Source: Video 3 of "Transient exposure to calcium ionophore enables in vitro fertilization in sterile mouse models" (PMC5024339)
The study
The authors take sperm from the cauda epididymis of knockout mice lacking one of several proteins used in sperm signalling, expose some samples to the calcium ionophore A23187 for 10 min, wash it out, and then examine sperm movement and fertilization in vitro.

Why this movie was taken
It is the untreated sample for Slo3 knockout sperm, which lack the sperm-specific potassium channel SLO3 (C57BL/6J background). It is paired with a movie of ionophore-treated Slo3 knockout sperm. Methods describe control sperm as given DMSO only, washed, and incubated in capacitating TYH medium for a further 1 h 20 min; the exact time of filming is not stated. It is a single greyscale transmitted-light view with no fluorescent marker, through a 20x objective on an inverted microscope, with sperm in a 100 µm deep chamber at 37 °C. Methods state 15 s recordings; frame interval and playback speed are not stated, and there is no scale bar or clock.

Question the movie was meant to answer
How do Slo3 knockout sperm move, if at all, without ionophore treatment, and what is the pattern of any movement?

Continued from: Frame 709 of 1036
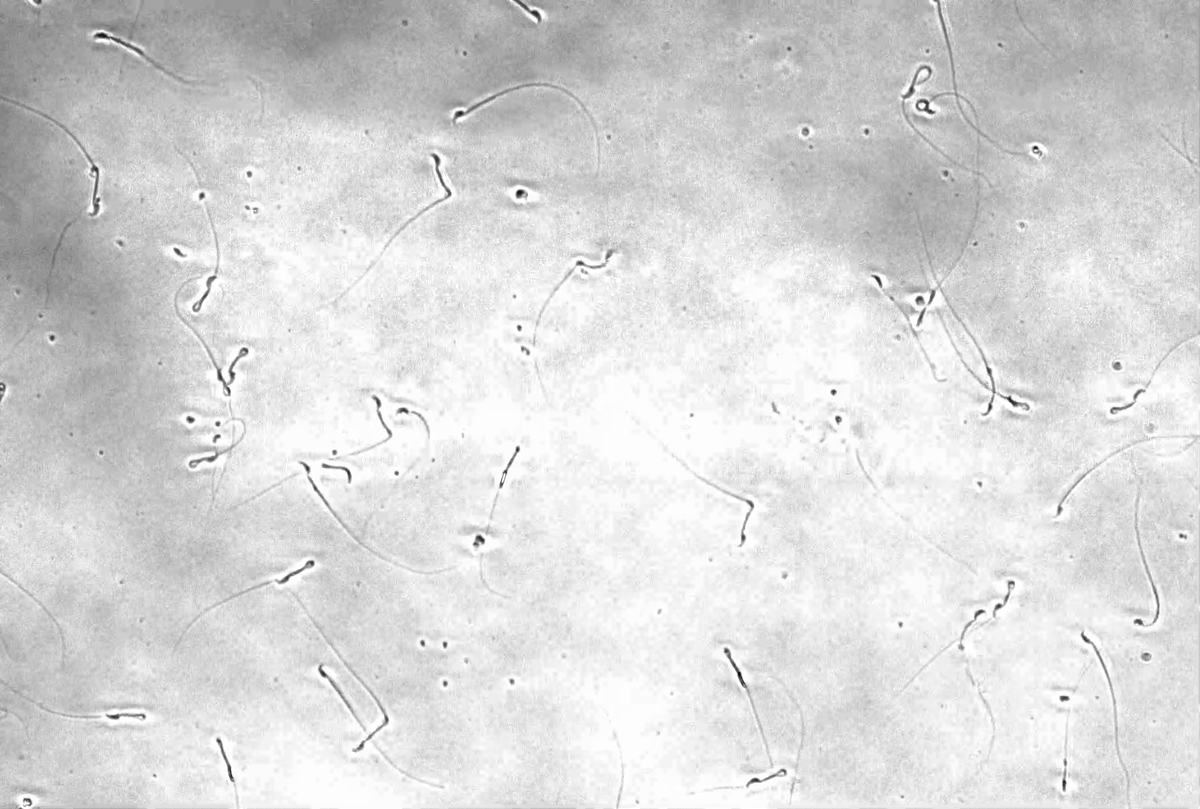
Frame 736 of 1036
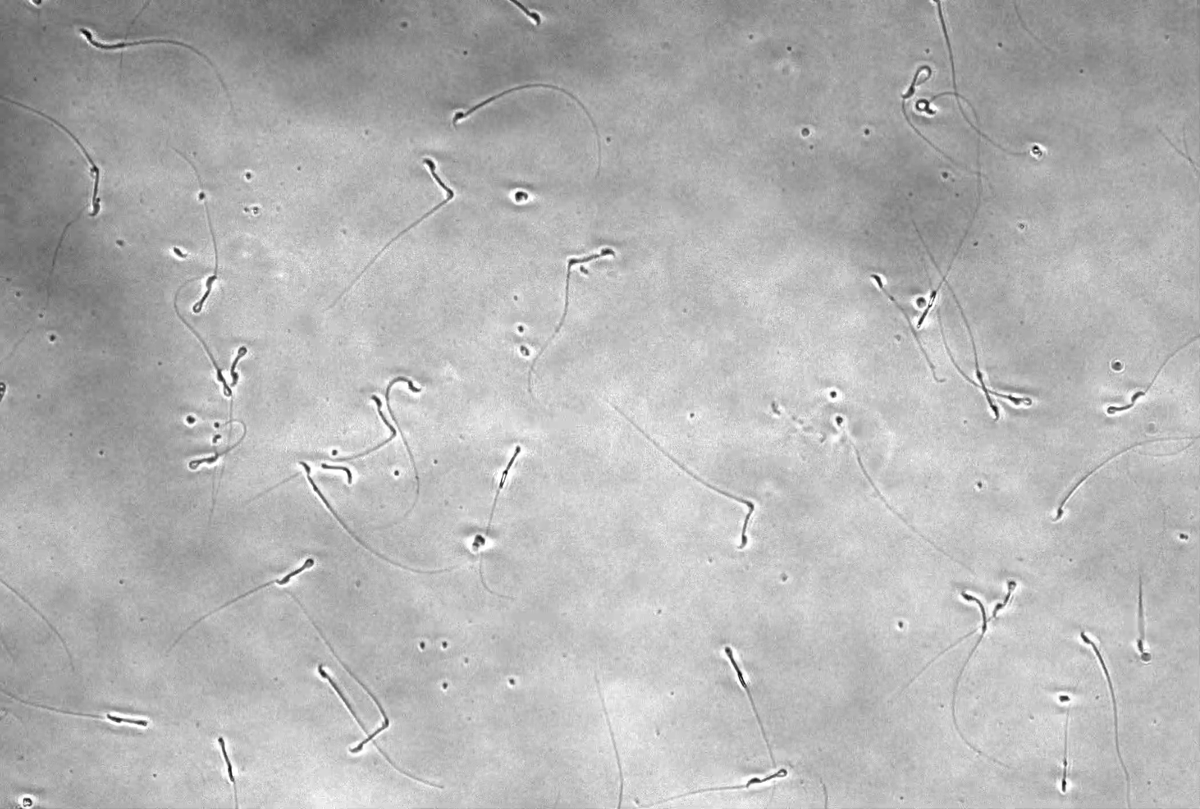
Dynein switches sides in several free Slo3-null swimmers, again with fast releases and slow build-ups. The sperm left of mid-field holds its hook at first, swings its head to the opposite side within about ten frames, then slowly deepens the new hook while the older bend lies further down its tail. The swimmer near the right edge also releases after a hold, ending almost straight with its head slightly further on. Its lower neighbour hooks the opposite way beside the folded cell, and the large swimmer near the top edge builds an S more gradually, edging forward.

In the mid-field elbow, the curved midpiece straightens as the angle opens, then the angle closes toward a right angle while the tail just beyond reverses its curve. Bending therefore reaches past this elbow; the fold does not stop the wave but probably misdirects its thrust. Hairpins stay folded.

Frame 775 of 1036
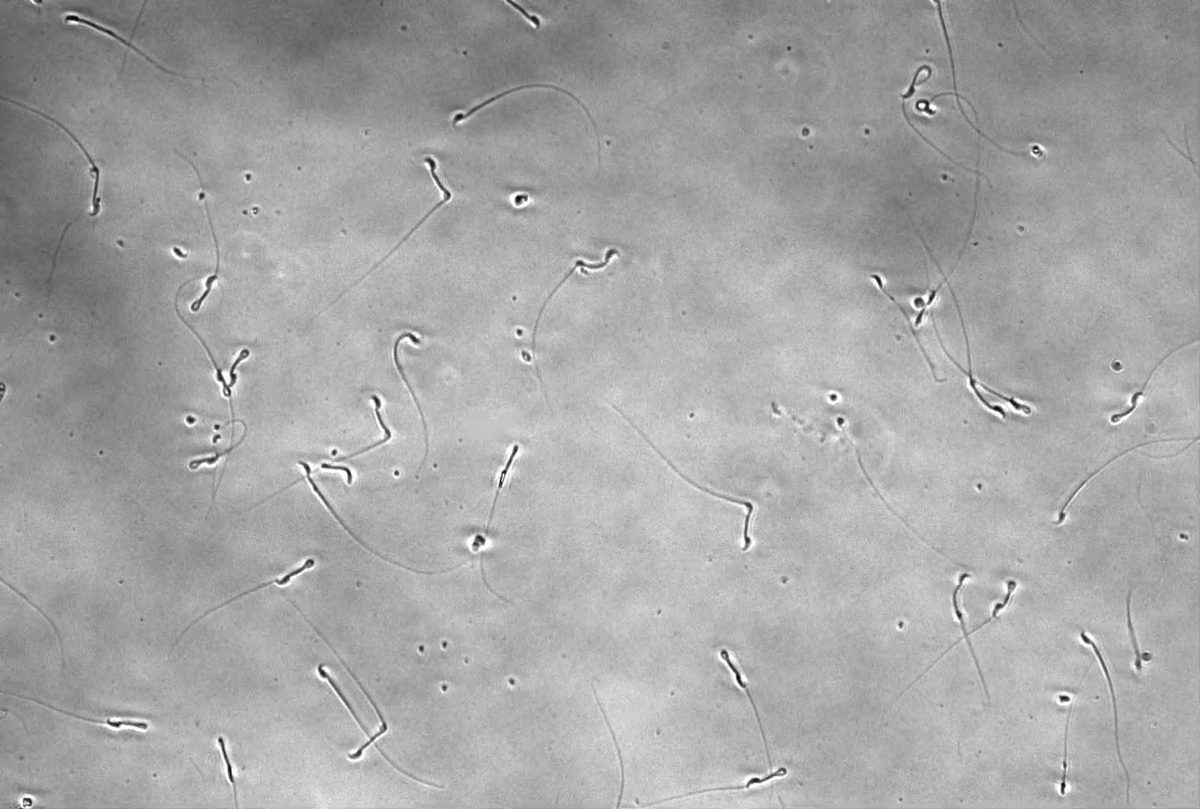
Dynein carries the sperm left of mid-field through a full two-sided beat, and this one gains ground. Its hook opens, the anterior tail bows to the opposite side, then straightens and hooks again on the original side, with the hook about a fifth of a sperm length further on and clear of the bent neighbour. The cycle takes about 39 frames, supporting the faster rate I suggested for this cell.

The mid-field elbow beats more slowly. Its angle closes, pauses, then opens as the midpiece curves and the head lifts, returning to a shape seen about 66 frames earlier. That repetition strengthens the case for active bending; the head swings, but the elbow itself shifts little, so the cell barely travels.

The large swimmer near the top edge again holds its hook, then releases it almost straight within several frames. The two swimmers near the right edge also open their hooks, while hairpins stay folded.

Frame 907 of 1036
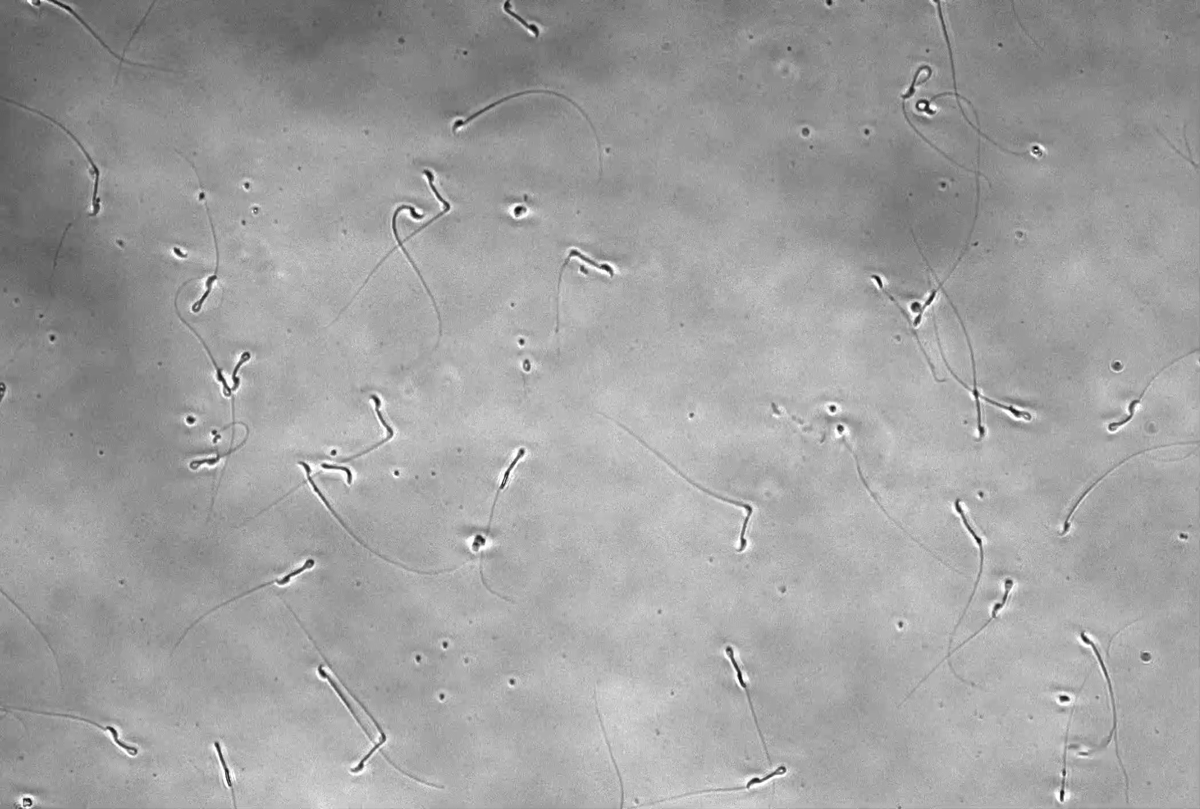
Dynein-driven beating now carries several Slo3-null swimmers clear distances, beat after beat. The sperm left of mid-field alternates its anterior bend about every 44 frames and advances roughly three-fifths of its length, crossing the tail of an elbowed cell. The sperm near the right edge moves on by about a third of its length, leaving the folded cell behind, while another slides alongside a neighbour below it. The large swimmer near the top edge hooks, straightens and begins to leave the field.

Without changing its location, the mid-field elbow repeats much the same sequence twice, at about 66-frame intervals: angle closing, head dipping, then lifting on a curved midpiece. The travelling sperm near the right edge beats no faster, about once every 75 frames, so bend geometry more than motor rhythm seems to limit the elbowed cell's progress.

In the crossed-tail cluster, one sperm swings away from its partner, then hooks and straightens. Near the lower left, a hairpin that had looked straight flexes again, and two other elbows swing by about 20 and 35 degrees, so folded cells go on beating weakly. Hairpins stay folded.

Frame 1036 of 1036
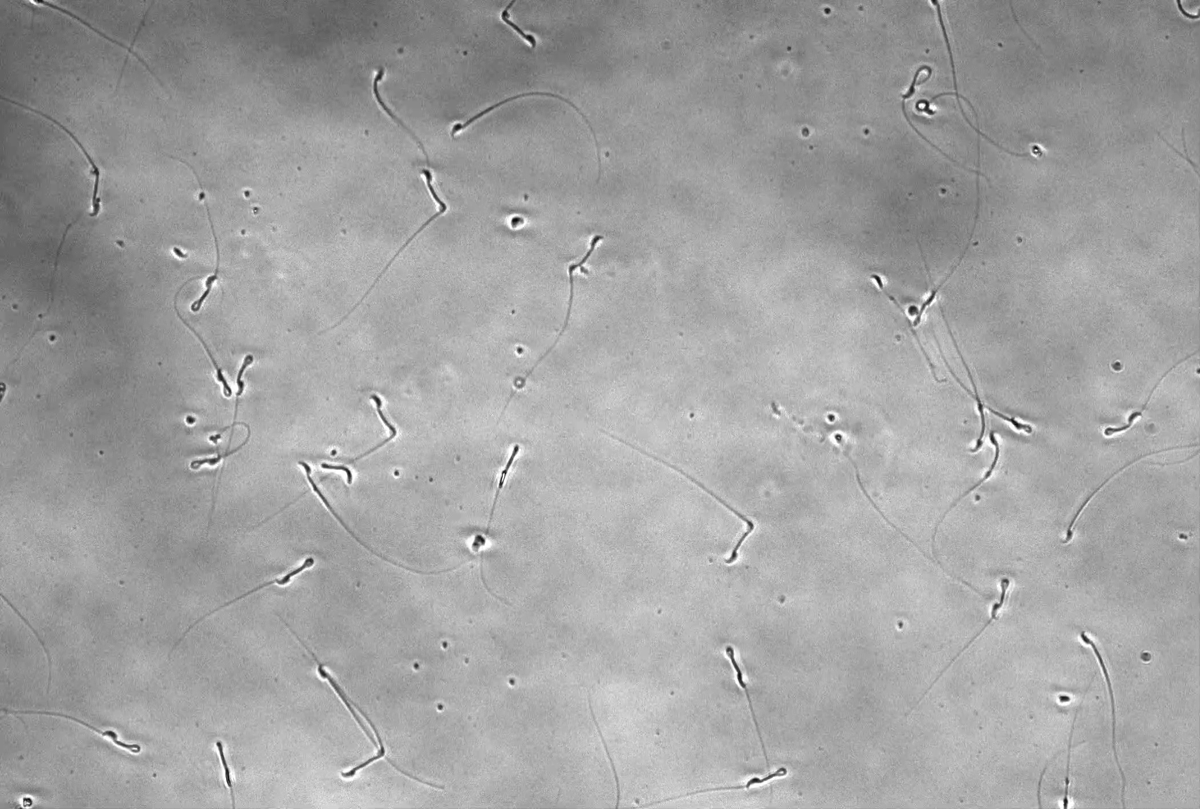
Dynein keeps driving two-sided beats that yield steady travel to the end of the movie. The sperm that crossed the elbowed cell's tail arches around its head, straightens past it and ends about two-thirds of a body length ahead. Near the right edge, another hooks deeply to one side, then the other, then the first again, gaining about a third of its length and meeting the crossed-tail cluster. That is roughly 80 to 86 frames per cycle, about twice as slow as the first cell. A third swimmer, which had slid along a stuck neighbour, carries its head out of the field at the lower edge. A cluster cell bends both ways in place, so it is probably tethered.

The mid-field elbow lifts its head on a curved midpiece, then stays open for longer than its earlier 66-frame cycle, so that rhythm was less regular than I implied.

Overall, Slo3-null sperm here retain motors and wave propagation. Many are persistently bent or folded and hardly travel, yet several of these still swing slowly. Large bends alone do not establish hyperactivation, and the link to depolarization, Ca2+ shortage or swelling remains inferred.

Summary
Dynein motors slide the axonemal microtubules to bend each tail, and alternating activity on opposite sides makes a beat. In this untreated Slo3-null sample, a minority of sperm swim, while most others are elbowed, hairpinned or stuck and hardly travel. By frame 361, some swimmers reverse their bends and one pushes past a hairpin cell. Around frames 511-571, bends pass tailward as opposite bends form near the head, and the mid-depth swimmer's beat is strongly asymmetric. Around frames 595-709, several cells hold a hook, then release it within one or two images. Swimmers repeat their shapes every 36 to 85 frames and gain roughly 0.1 to 0.2 body length per beat, so five of them each cover more than a body length and the fastest about four. Folded cells are not all still: several elbows and hairpins swing their midpieces by 20 to 30 degrees, often about every 80 frames, while cells stuck to the glass stay within a few degrees. Suspended debris drifts slowly one way, which explains the slow shift of loose cells but not these rhythmic swings. Each image is repeated about three times in this file, and two companion movies repeat theirs differently, so real beat rates are uncertain. Links to depolarization, Ca2+ shortage or swelling are inferred.

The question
Without ionophore, some Slo3-null sperm swim, but most do not travel. Swimmers make large, mostly two-sided bends, often deeper on one side, with small but steady gains. Others bend in place, and elbows and hairpins keep their folds while many swing weakly. The movie answers whether and how they move fairly clearly: frames 361, 553-571 and 709 show reversal and propagation, frames 775-1036 show travel, and comparing frames 1 and 1036 shows persistent folds. It answers only partly on pattern. Deep bends resemble hyperactivation but do not establish it. If the file spans the stated 15 s, beats run at only about 1 to 2 per second, well below the roughly 4 to 9 per second reported for hyperactivated and activated mouse sperm [PMC4354980]; altered playback could explain that as easily as a slow motor. Without wild-type or ionophore-treated cells here, neither the defect's size nor any rescue can be judged.

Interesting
First, the mid-field elbowed cell bends its midpiece and the tail beyond the elbow (frames 709-736), repeating at roughly 66-frame intervals for a time, and other elbows swing rhythmically with smaller amplitude. An elbow may misdirect thrust without stopping the motor. I am fairly confident of active bending, less so of the mechanism. High-speed curvature tracing and flow mapping around angled and straight cells would test it.

Second, several swimmers hold a hook, then release it within about four frames (frames 616, 649, 709), only one or two recorded images. This could be stress-triggered dynein switching, elastic recoil or both. The pattern is clear, its speed and cause uncertain. Faster recording, and varying medium viscosity and ATP in demembranated sperm, could help separate them.

Third, persistent folds and open, freely beating tails coexist throughout. Cells may differ in swelling, maturation or damage; angular tails in SLO3-deficient sperm have been attributed to poor volume control [PMC8722334]. The coexistence is certain, the cause a guess. Filming release into media of different osmolarity, then mild demembranation, would show whether folds are osmotic and reversible; viability and ATP assays would test damage.

